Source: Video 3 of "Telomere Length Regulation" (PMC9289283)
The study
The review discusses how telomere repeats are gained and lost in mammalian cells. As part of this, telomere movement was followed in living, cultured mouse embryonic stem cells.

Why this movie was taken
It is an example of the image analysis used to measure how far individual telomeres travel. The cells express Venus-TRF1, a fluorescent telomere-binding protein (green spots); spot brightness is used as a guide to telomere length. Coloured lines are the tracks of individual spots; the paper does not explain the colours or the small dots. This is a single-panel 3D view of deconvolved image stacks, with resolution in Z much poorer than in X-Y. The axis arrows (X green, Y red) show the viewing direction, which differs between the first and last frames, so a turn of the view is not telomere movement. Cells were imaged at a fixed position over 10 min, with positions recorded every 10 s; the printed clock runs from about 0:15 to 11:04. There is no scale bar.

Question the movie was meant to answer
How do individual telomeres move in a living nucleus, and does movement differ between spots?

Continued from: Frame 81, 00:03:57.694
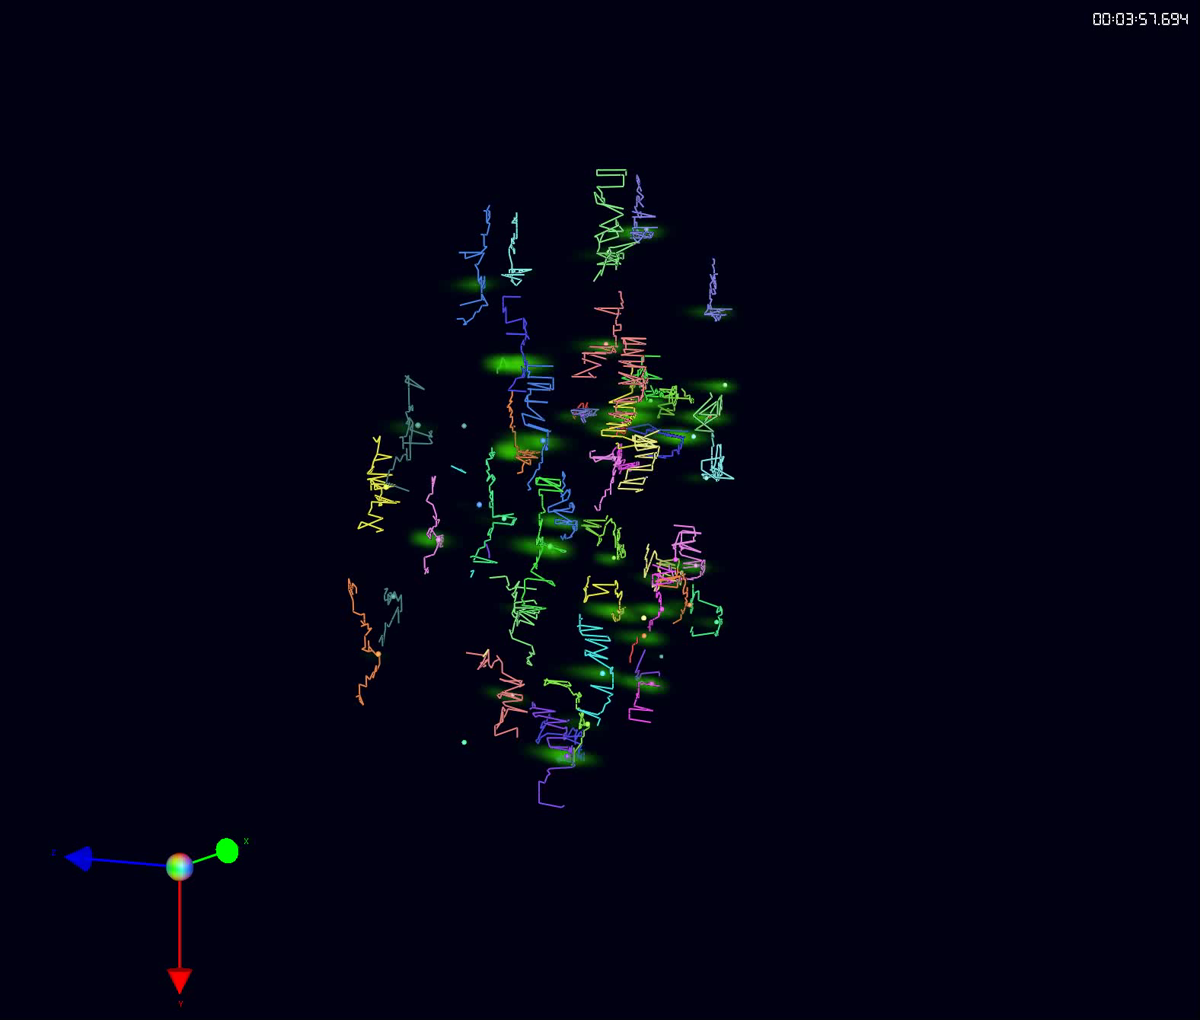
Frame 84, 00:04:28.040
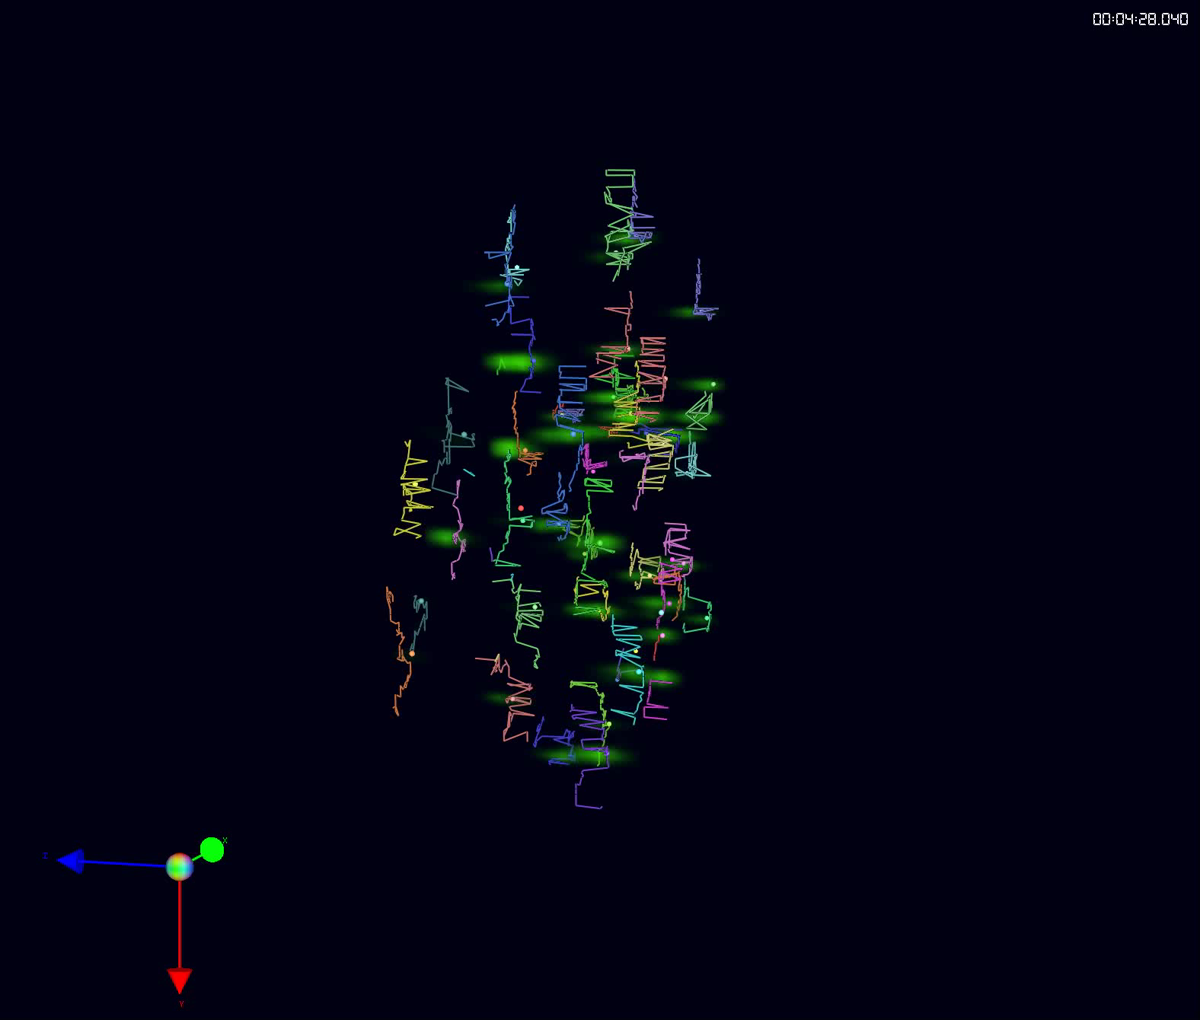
The nucleus is in a quiet phase, with its telomeres making only small, mixed movements. Two upper ends slip slightly down their tracks, while one low on the left flank and one at the lower right rise a little, and many others hold level. No common drift explains this; local wandering, slight nuclear tipping or deformation, and localization error all could. A faint left-flank end, probably the one that climbed alone earlier, also slips back, mostly in the first twenty seconds, favouring tethered wandering over lasting release.

Near side-on, the telomeres span roughly half as much depth as height, so the nucleus may be flattened, unless the stack missed part of it or depth is misscaled. Many tracks show square side-to-side steps of similar width, suggesting depth positions jumping between imaging planes rather than telomere motion.

Two bright central telomeres merge while a pair left of centre separates; their tracks do likewise, so both changes are mostly parallax.

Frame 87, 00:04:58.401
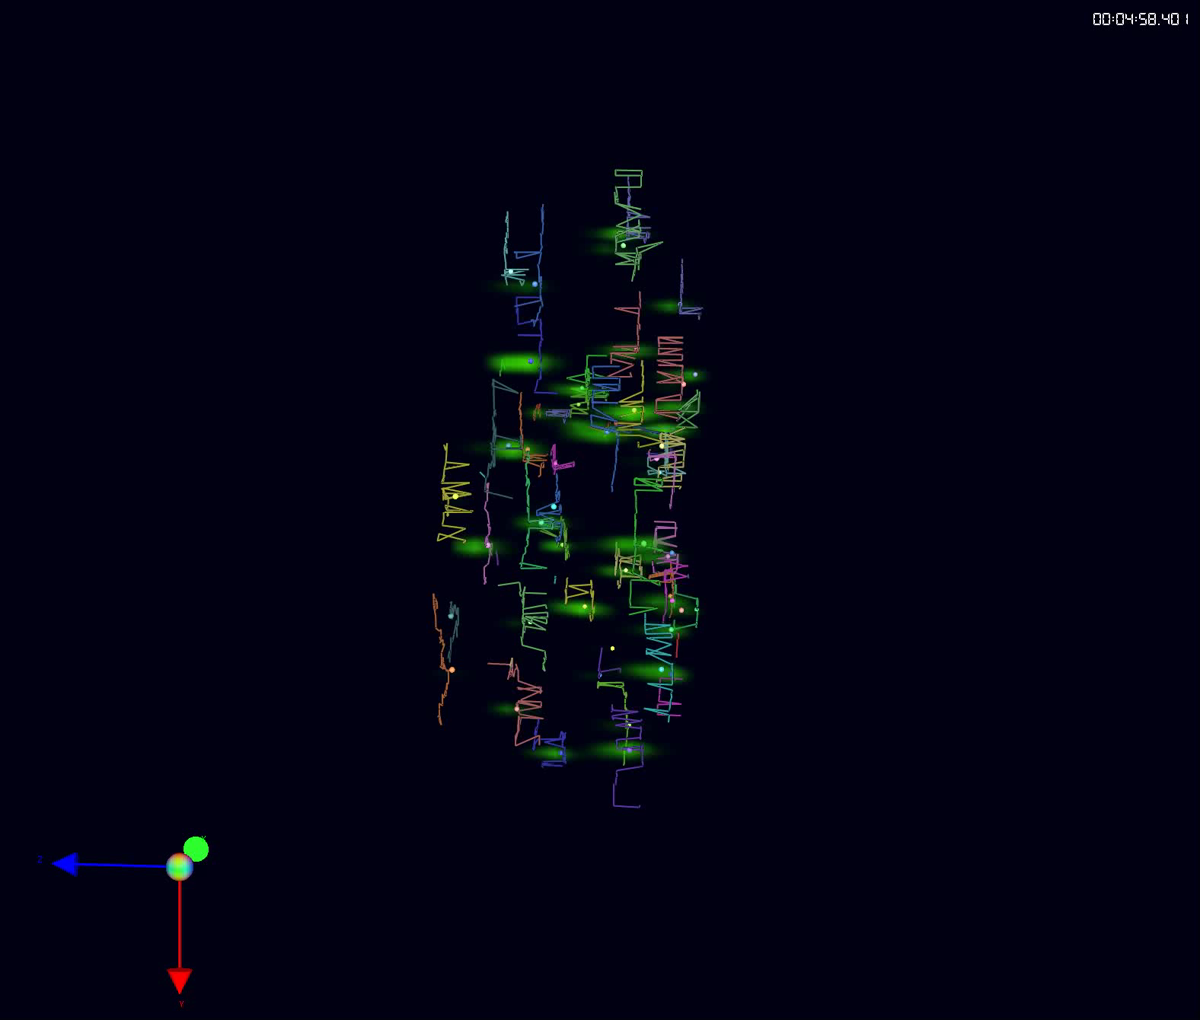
The nucleus is probably turning back, by about one degree counterclockwise about the first-pass viewing axis, now almost edge-on. In the first pass the same half minute lifts the right flank while the left hardly rises. In this view four dim ends on the left side, which belong to the first pass's left flank, sink slightly along their own tracks, while several on the right, clearest near the upper right, rise; most central and lower ends hold nearly level. Height change does not depend measurably on depth, so tipping in depth is unlikely to be the main cause.

The sinking is staggered: one end moves mainly in the first twenty seconds, another around 4:38-4:48 and a third mostly afterwards, while a bright left-side neighbour rises briefly before sinking. This favours uneven deformation or local chromatin wandering added to the turn. The steps are small, and some sinking ends have almost no visible Venus-TRF1, so localization error remains possible.

The merged central telomeres come apart with their tracks, as do the pair at the bottom. That supports alignment along the view for both mergers, rather than telomeres associating and releasing. The square sideways steps look more regular as depth lies almost fully across the view, strengthening the plane-jump explanation.

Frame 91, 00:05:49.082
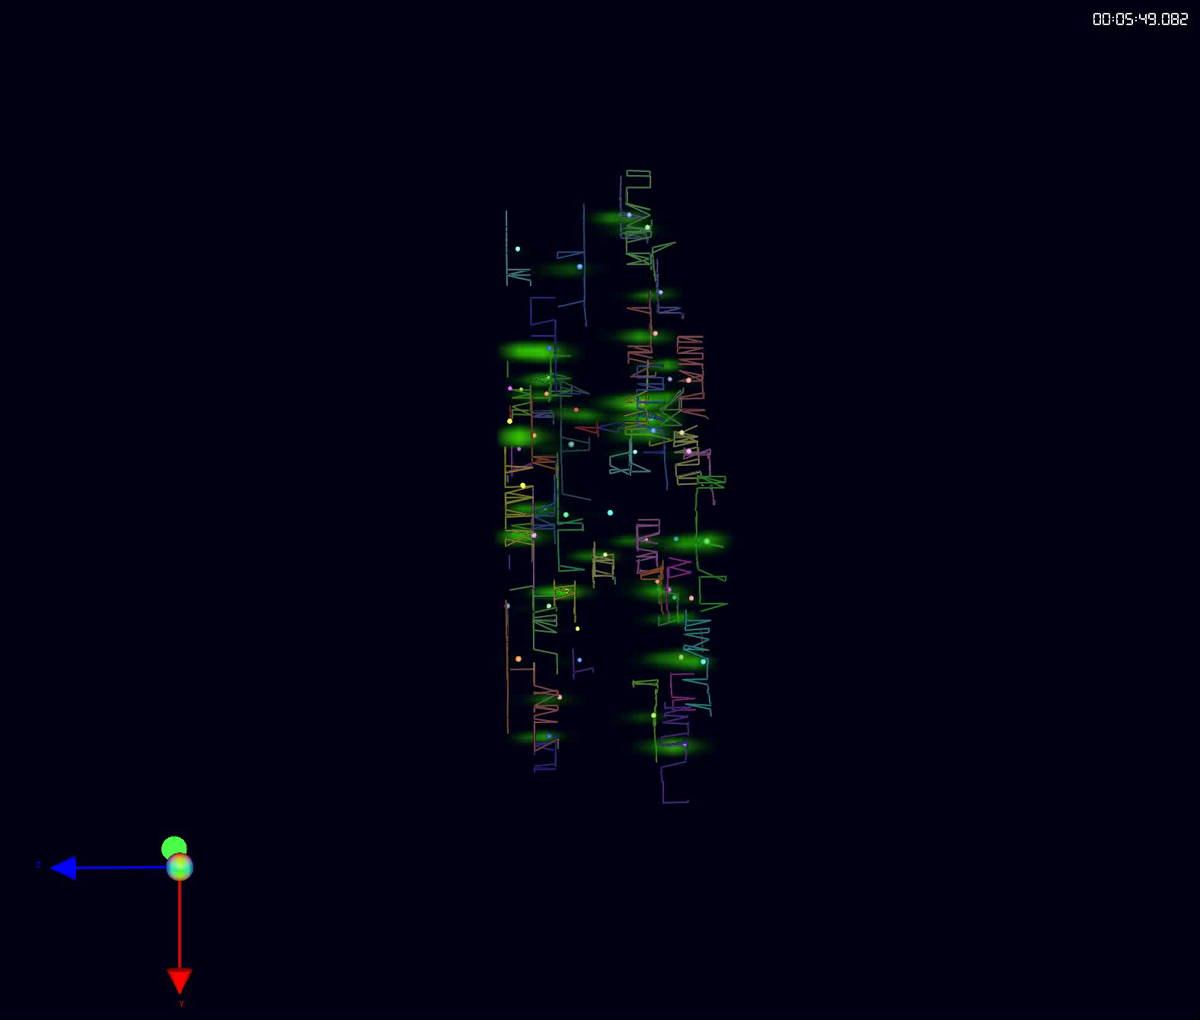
The nucleus is drifting upward again after its quiet phase while still turning back, by about another degree counterclockwise about the first-pass viewing axis. Telomeres at most heights and depths climb their tracks, those on the first pass's left flank least. The shared rise is spread over the whole interval at a fairly even rate rather than coming as one burst, although single ends step at their own times. The dim left-side ends that sank earlier now rise too. Movement of the whole cell or cytoskeletal forces could produce this; stage drift could supply the shared part.

The rise is uneven: at the bottom, the dim left end climbs several times as far as its bright neighbour at another depth, while a bright mid-height right end hardly advances. The turn accounts for some of this; deformation or local tethering could add the rest.

Fully side-on, several left tracks share one straight edge, and bright telomeres there look abruptly cut. The stack probably ends inside the nucleus, weakening my earlier suggestion of flattening and perhaps explaining why some tracked ends there show little Venus-TRF1. The now rectangular, evenly spaced steps further support jumps between imaging planes rather than telomere motion.

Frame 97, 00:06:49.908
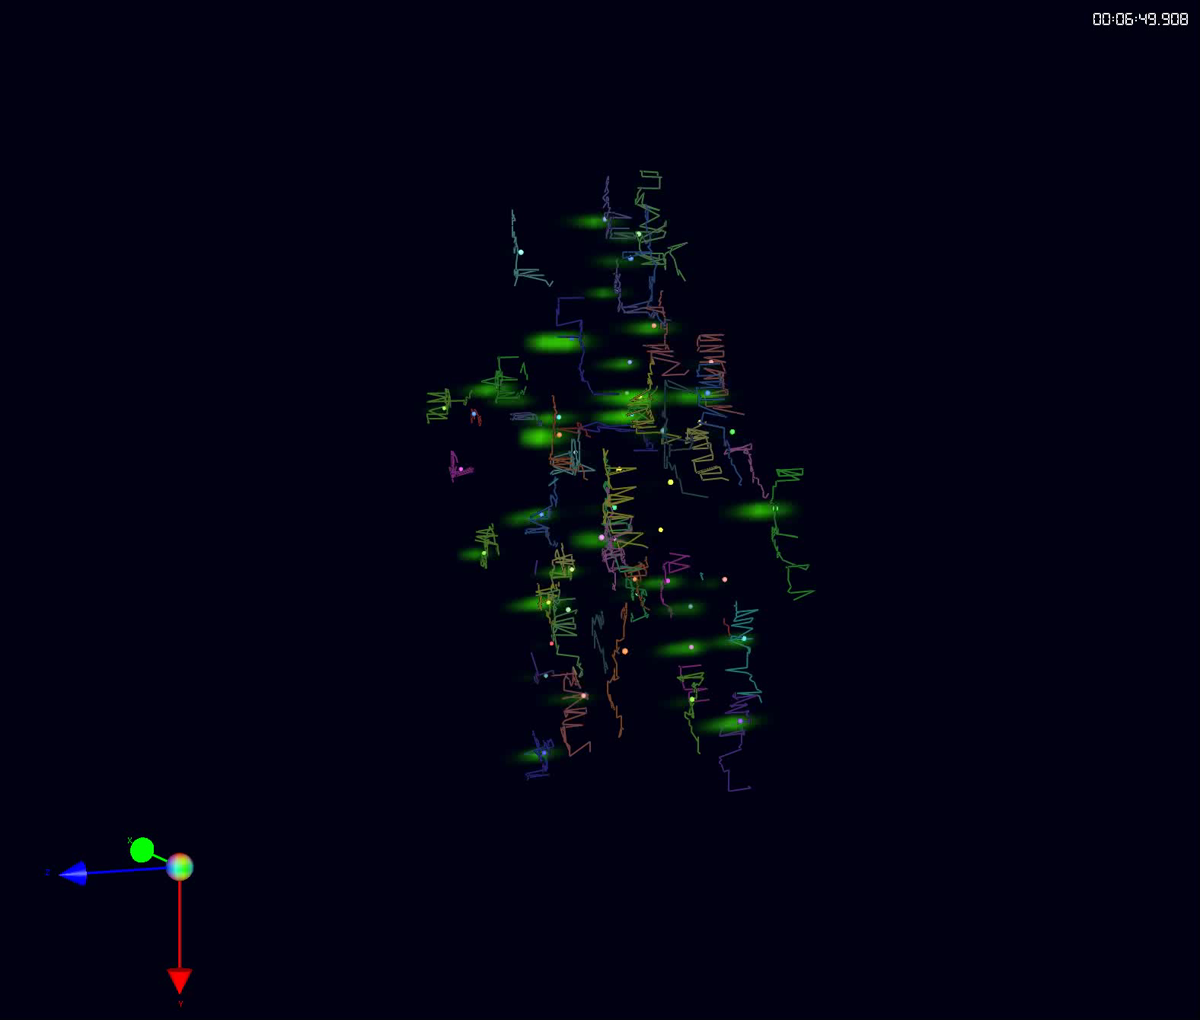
The nucleus is turning again, by about three degrees clockwise about the first-pass viewing axis and almost entirely after 6:19, with a small tip in depth added and little shared upward drift. Edge-on, telomeres on the right side of this view climb most. After allowing for their tracks' own shift, the large right-hand telomere and a faint end above it rise clearly, mostly after about 6:19. Several left-side ends rise little, and those at the top hold level or sink slightly. Uniform drift cannot explain this difference; the turn and tip explain much of it, as fluctuating cytoskeletal forces might cause, and local chromatin constraint could add more. Two lower-right neighbours also differ: one climbs its track while the brighter one hardly advances.

As the view turns back from side-on, the crowded bright centre resolves into several telomeres whose tracks part, so they probably lie at different places along the view rather than in one cluster. The long track that looked straight on the left edge now appears wavy. Its end therefore moved sideways while its recorded depth stayed fixed, supporting a position held at the stack's boundary rather than truly straight telomere motion.

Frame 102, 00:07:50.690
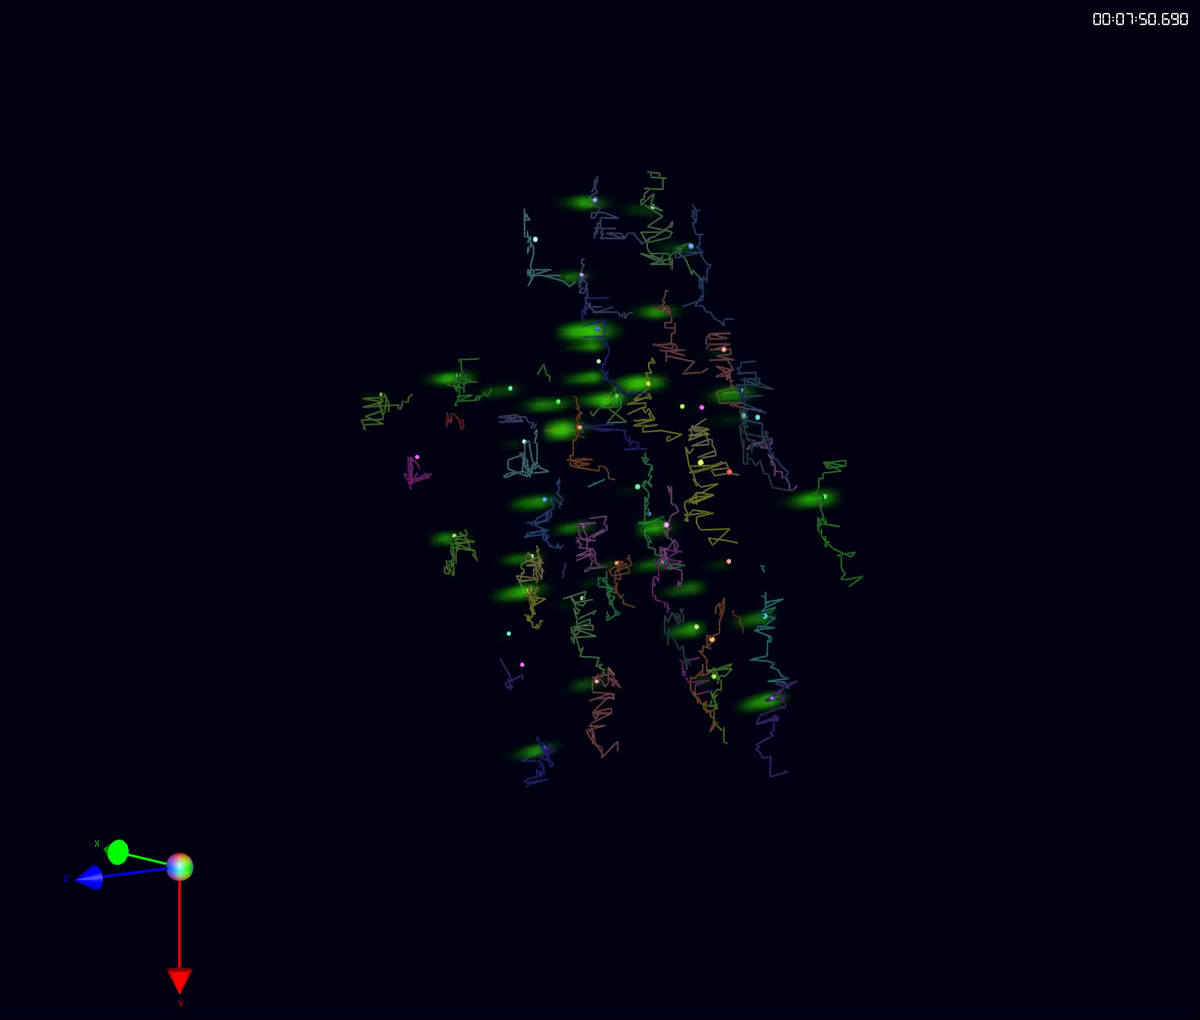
The nucleus now makes its strongest upward drift while turning back about one degree counterclockwise about the first-pass viewing axis, so the telomeres leading the climb have changed. After subtracting each track's own shift, most ends on the left side and through the centre rise by similar amounts. Two ends at the top, which held level or slipped before, now rise most, climbing gradually through the minute. The large right-hand telomere, among the leaders before, now advances less than most, as does an upper-right end. Leaders becoming laggards is what a turn followed by its partial reversal would produce, so it does not by itself show fast and slow classes of telomere; deformation and local tethering could add to it. Stage drift could supply the shared part but not these differences.

One broad spot at mid-height resolves into two telomeres as their tracks part, while a fainter end slides beneath the brightest upper telomere. Both changes are probably parallax, not dissociation or clustering.

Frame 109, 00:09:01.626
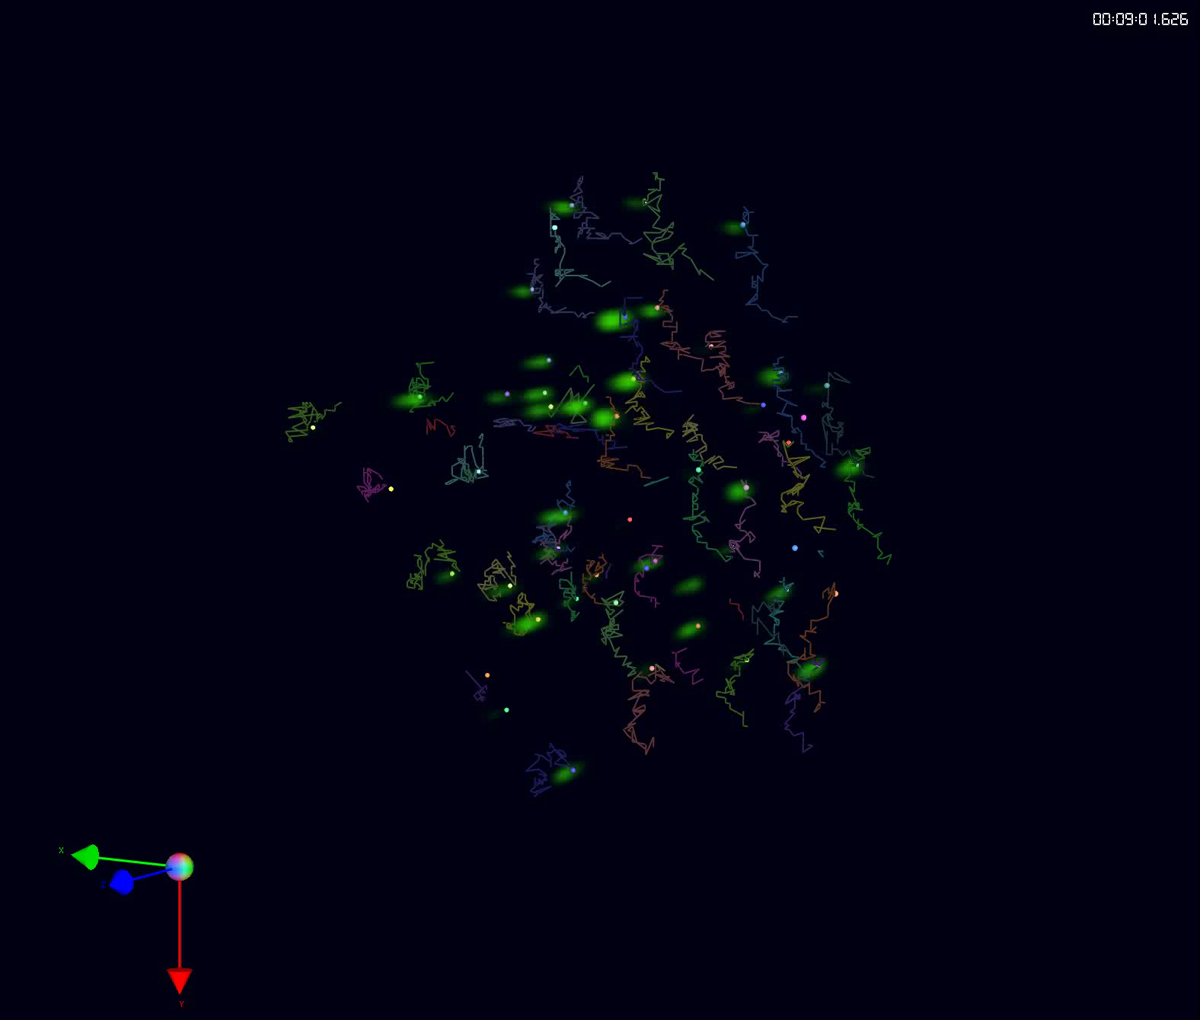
The nucleus is now probably turning as a body, and this turn dominates its telomeres' motion. After allowing for each track's own shift, left-side ends sink while most right-side ends rise. The upper-left pair sits at the left edge of its tracks, while the lowest end has swung to the right of its own. All four directions fit a counterclockwise turn of a few degrees, which stage drift or depth tipping alone would not produce. Several left ends sink mainly after about 8:21, so the turn is unsteady. The axes suggest that we now look from the opposite side, making this the clockwise twist of the first pass seen in reverse, not a new event. Shifting cytoskeletal forces could drive it.

Local differences remain: at the lower right, a faint end climbs much further than its bright neighbour, although depth and uneven deformation could contribute. The crowded central telomeres spread with their tracks, again parallax, and spots become rounder as the poorly resolved depth axis turns away, confirming that their elongation was optical.

